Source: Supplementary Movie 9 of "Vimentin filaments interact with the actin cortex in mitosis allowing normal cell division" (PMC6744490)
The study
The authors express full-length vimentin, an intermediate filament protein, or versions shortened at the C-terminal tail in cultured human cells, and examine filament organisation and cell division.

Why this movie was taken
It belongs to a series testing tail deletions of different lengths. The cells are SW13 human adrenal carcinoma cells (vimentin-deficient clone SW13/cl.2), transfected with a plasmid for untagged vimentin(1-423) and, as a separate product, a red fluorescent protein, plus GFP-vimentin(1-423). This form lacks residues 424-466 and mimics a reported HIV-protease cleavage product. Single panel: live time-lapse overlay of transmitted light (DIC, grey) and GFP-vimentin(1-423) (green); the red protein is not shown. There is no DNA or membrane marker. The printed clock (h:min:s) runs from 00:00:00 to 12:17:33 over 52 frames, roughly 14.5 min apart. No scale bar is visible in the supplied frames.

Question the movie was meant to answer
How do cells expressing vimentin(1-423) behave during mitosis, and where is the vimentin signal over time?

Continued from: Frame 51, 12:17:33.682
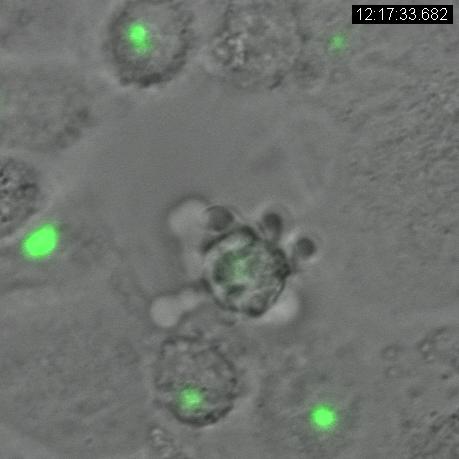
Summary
SW13/cl.2 cells lack their own vimentin, so the GFP signal shows what the introduced vimentin(1-423) can build. It forms interior aggregates throughout, with no extended network. Between 00:00 and 00:45, haze and separate foci draw together into dense bodies. One also grows: the total signal in the lower spread cell rises about fourfold by 02:45, probably by adding new protein. The inclusions then tilt, round up and elongate as cohesive bodies.

The central event is the fate of the upper labelled cell. It is rounded from the first frame to 10:47, its diameter varying by only about 7% either side of the mean, and never respreads or forms a furrow. Its vimentin is first an off-centre cluster, then a central haze from about 04:15, and sharpens off-centre into a tiny ring at 10:17. At 11:02 it recoils and blebs violently while keeping its GFP, draws most blebs in by 12:02, then swells with pale lobes at 12:17, probably dying.

The lowest labelled cell, flat by then, blebs from 02:00, loses its vimentin mass and collapses by 03:00, so it probably dies too. Other cells contract, bleb and respread. One unlabelled cell at the field edge, rounded from about 04:00 and respreading by 05:15, may have divided normally.

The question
Vimentin location is clear: at 00:00, 03:00, 06:15, 09:15 and 12:17 the signal is interior. In the rounded cell, GFP near the rim is about 7 to 25% of that in the core, against about 40% in a wild-type companion cell. Full-length vimentin in these cells moves to the periphery in mitosis and interacts with the actin cortex, a role that needs the tail (PMC9235546).

The best reading of the upper cell is mitotic catastrophe: arrest in mitosis, then death. Nearly 11 hours of rounding far exceeds the hour or so in which a companion 1-423 cell rounds and divides, and the authors describe this recording as ending in mitotic catastrophe. The movie alone cannot prove it, because there is no DNA marker, the dark bar at 03:00 does not persist, and rounding began before recording. One cell cannot show that the tail deletion is the cause; a 1-423 companion cell does divide, passing its aggregate to one daughter.

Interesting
1. Vimentin is hazy in the long-rounded cell but dense in spread cells. A 1-411 companion cell also loosens its aggregate over about two hours of rounding and later dies by blebbing, while the dividing 1-423 cell keeps a compact one. Long exposure to mitotic kinases might therefore loosen the aggregate, though expression or focus could explain it. Confidence is low to moderate. Test with H2B imaging, phospho-vimentin staining and FRAP at matched expression.

2. Foci merge and grow, then deform without dispersing. They could be aggresome-like bodies gathered by dynein, or bundled filaments. N-terminal tags themselves promote aggregation unless untagged vimentin is present (PMC9181571), but the wild-type companion cells spread their vimentin more widely. I am confident of cohesion and growth, not of the mechanism. Test with pericentrin and ubiquitin staining, nocodazole or dynein inhibition, and electron microscopy.

3. Cells with little or no visible GFP also round or bleb (01:00, 04:45, 09:45). One may be ordinary mitosis; the rest could reflect weak adhesion, transfection stress or phototoxicity, or untagged vimentin present unseen. Test with the red channel, full-length and untransfected controls, reduced illumination, and caspase and membrane-permeability reporters.

